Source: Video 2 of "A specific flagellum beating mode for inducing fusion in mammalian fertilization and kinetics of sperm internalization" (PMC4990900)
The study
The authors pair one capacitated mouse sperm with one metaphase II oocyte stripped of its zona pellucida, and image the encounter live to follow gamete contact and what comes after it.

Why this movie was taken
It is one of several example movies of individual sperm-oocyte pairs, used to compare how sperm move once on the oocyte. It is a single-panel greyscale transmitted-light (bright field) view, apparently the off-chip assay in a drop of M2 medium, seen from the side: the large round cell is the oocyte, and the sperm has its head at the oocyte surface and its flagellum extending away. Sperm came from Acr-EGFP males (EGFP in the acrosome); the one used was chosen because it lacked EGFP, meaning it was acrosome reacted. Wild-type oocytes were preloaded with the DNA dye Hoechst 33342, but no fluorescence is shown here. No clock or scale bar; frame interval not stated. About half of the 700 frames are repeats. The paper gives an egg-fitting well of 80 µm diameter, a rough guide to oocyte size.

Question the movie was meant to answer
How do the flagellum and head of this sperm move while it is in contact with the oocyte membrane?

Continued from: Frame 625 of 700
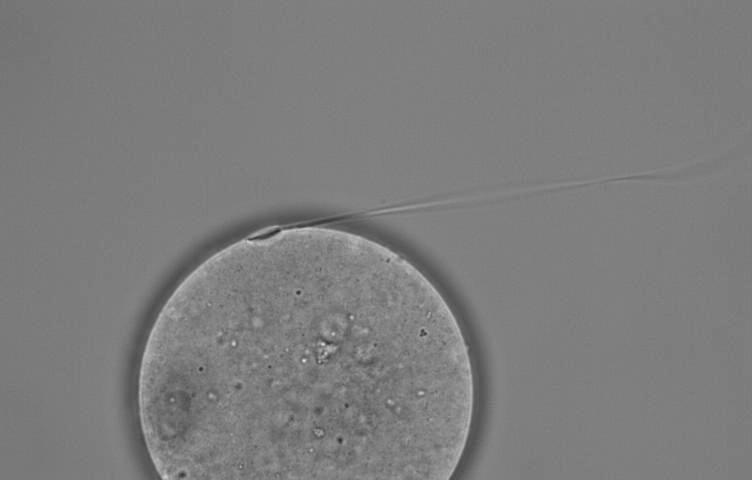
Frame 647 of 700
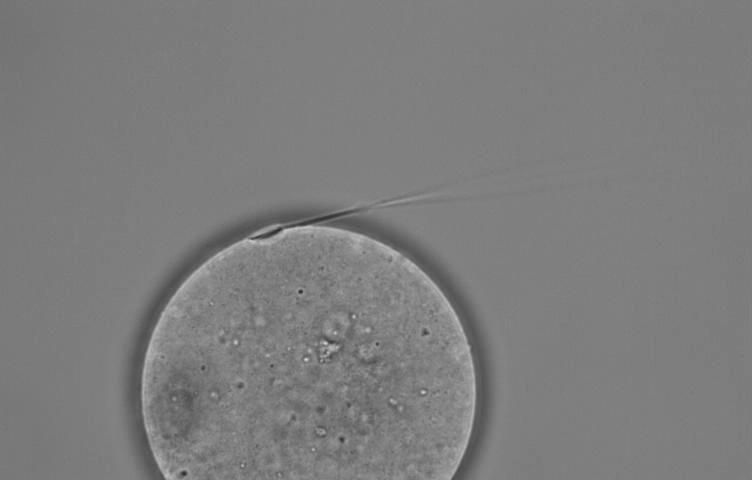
The sperm settles into its wide beat and the oocyte finishes its recoil, so frame 625 caught this exit midway rather than a separate intermediate state. The midpiece lifts further early on and the modest pinched sweep opens into a full fan, which then persists with the proximal principal piece blurred. Dynein-driven side motion therefore probably now involves most of the tail behind the midpiece, though a turned beat plane is still possible.

Oocyte, inclusions and head shift together by another half micrometre or so toward the tail side, mostly while the fan is opening, then creep only slightly. The recoil thus follows midpiece lift across two steps, favouring graded thrust over an on-off push.

The head's angle barely changes as the midpiece rises; bending at the neck and midpiece probably absorbs the lift. Some inclusions blur as others sharpen and the head looks slimmer, consistent with slight rolling or a depth change. The head shows no clear slip; fusion remains undetermined.

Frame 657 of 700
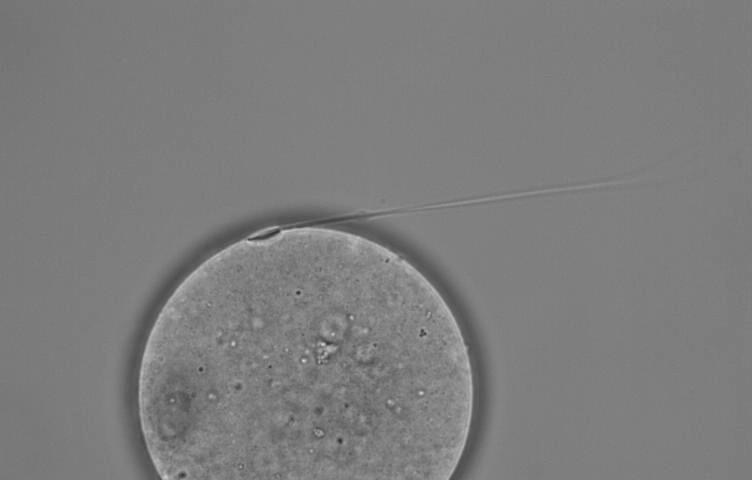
The sperm drops out of its wide beat into the pushing posture once more, and the bound oocyte is displaced along with it. At first the tail still fans and the oocyte barely moves. The sweep then narrows, the droplet-like swelling sharpens, and the midpiece lowers by a few degrees in successive steps. By the end the tail is nearly straight and flares only near its tip, so dynein-driven beating continues distally.

Oocyte, inclusions and head shift together by a little over half a micrometre toward the head end and slightly inward. More than half of that comes early, as narrowing and lowering begin together; the rest follows as the midpiece keeps dropping. The pattern at frames 361 and 605, with most movement at the final drop, is therefore not fixed, and thrust graded with midpiece angle fits better.

Inclusions near the tail-side cortex sharpen as the neck and midpiece pale, consistent with slight rolling or tilting in depth. The head keeps its angle to the membrane without clear slip, so adhesion appears to hold; fusion remains undetermined.

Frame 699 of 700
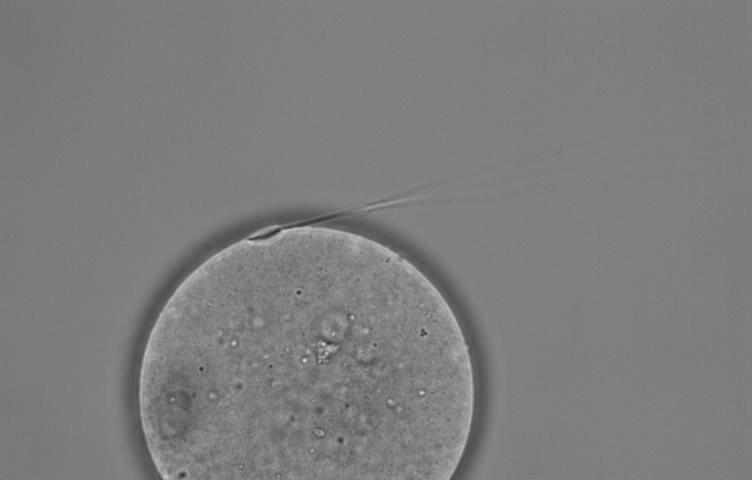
The sperm runs through one more cycle of its two beats and ends the movie still attached and beating. The tail opens into a fan with the midpiece raised, narrows, and drops to the pushing posture with the droplet-like swelling sharp. It then slims and reopens into a fan as the midpiece lifts.

Oocyte, inclusions and head recoil by about 0.3 µm during the fan, return about 0.4 µm toward the head end as the midpiece lowers, and are roughly halfway back again at the end. This again fits thrust graded with tail posture, acting through a held contact against fluid drag.

Over the movie, the head is rocked with the oocyte, without slip above about 0.1 µm over any well-focused switch and without rotation above about a degree. The neck and midpiece absorb most of the tail's swing. In mouse oocytes with an intact zona, fusion is marked by arrest of the beat, although some sperm stop without fusing (PMC12894720). This persistent beat therefore suggests, without proving, that the pair has not yet fused. A slowly turning beat plane also remains possible.

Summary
An acrosome-reacted sperm stays attached to the bare oocyte membrane and pushes on it through a held contact from frame 1 to 699. Adhesion keeps the head nearly flat in a shallow dip, while dynein-driven bending swings the tail behind it. The flagellum alternates between a wide beat with the midpiece raised (frames 1, 373, 585, 699) and a lowered posture, its midpiece nearly straight and side motion mostly distal (frames 241, 577, 657). It lowers about twenty times, fully or partly, at irregular intervals of roughly 16–65 frames. When the midpiece lowers, oocyte, inclusions and head move together toward the head end, usually by 0.5–0.6 µm and by up to about 0.9 µm near frame 610 (assuming an 80 µm oocyte); they recoil when it lifts, with at most a slight delay. Partial lowerings (frames 35, 305) push less, so the push probably grades with tail posture. From about frame 487 a focus or depth change alters which inclusions are sharp. Beating persists to the end, with no visible head entry, but bright field cannot show membrane fusion.

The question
The movie answers this largely. The fan opens in the plane of view, so the tail sweeps toward and away from the oocyte, roughly perpendicular to its membrane, and it never visibly stops. The head keeps its site and its angle: beyond moving with the oocyte it slips by no more than about 0.1 µm and turns by no more than about a degree at well-focused switches. In another pair from the same study (Supplementary Video 3), a more vigorous beat pitches the head by about 13° on the membrane, so the head motion here is weak. The neck and midpiece probably absorb most of the swing. In other mouse work, vigorous beating that drives push-up movements of the head is linked to fusion (PMC12894720); no such head movement is visible here. Without a clock, frequencies cannot be given. Tethered mouse sperm beat at about 7 Hz (PMC8159377), so frames may blur or undersample single strokes, and some of the slow alternation could be a sampling effect. One side view cannot exclude a turning beat plane or small head roll.

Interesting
First, the flagellum switches reversibly between two beat states while the head is held. This could reflect dynein or calcium regulation, a turning beat plane, or sampling of a faster rhythm. I am confident of the alternation, unsure of its cause. High-speed three-dimensional tracking with calcium imaging, with and without CatSper inhibition, would test this.

Second, the oocyte shifts and recoils with midpiece angle, so it may report net thrust through the contact. I am confident of the coupling, less of graded force. Simultaneous flagellar tracking and micropipette or optical-trap force measurement would test it.

Third, a swelling about 20 µm behind the head, a midpiece length, persists; it is probably a retained cytoplasmic droplet. It might mark incomplete maturation or osmotic swelling and alter local bending. I am moderately sure of its identity and unsure of any effect. Electron microscopy or membrane dye could identify it; comparing binding, beating and fusion in sperm with and without it would test relevance.

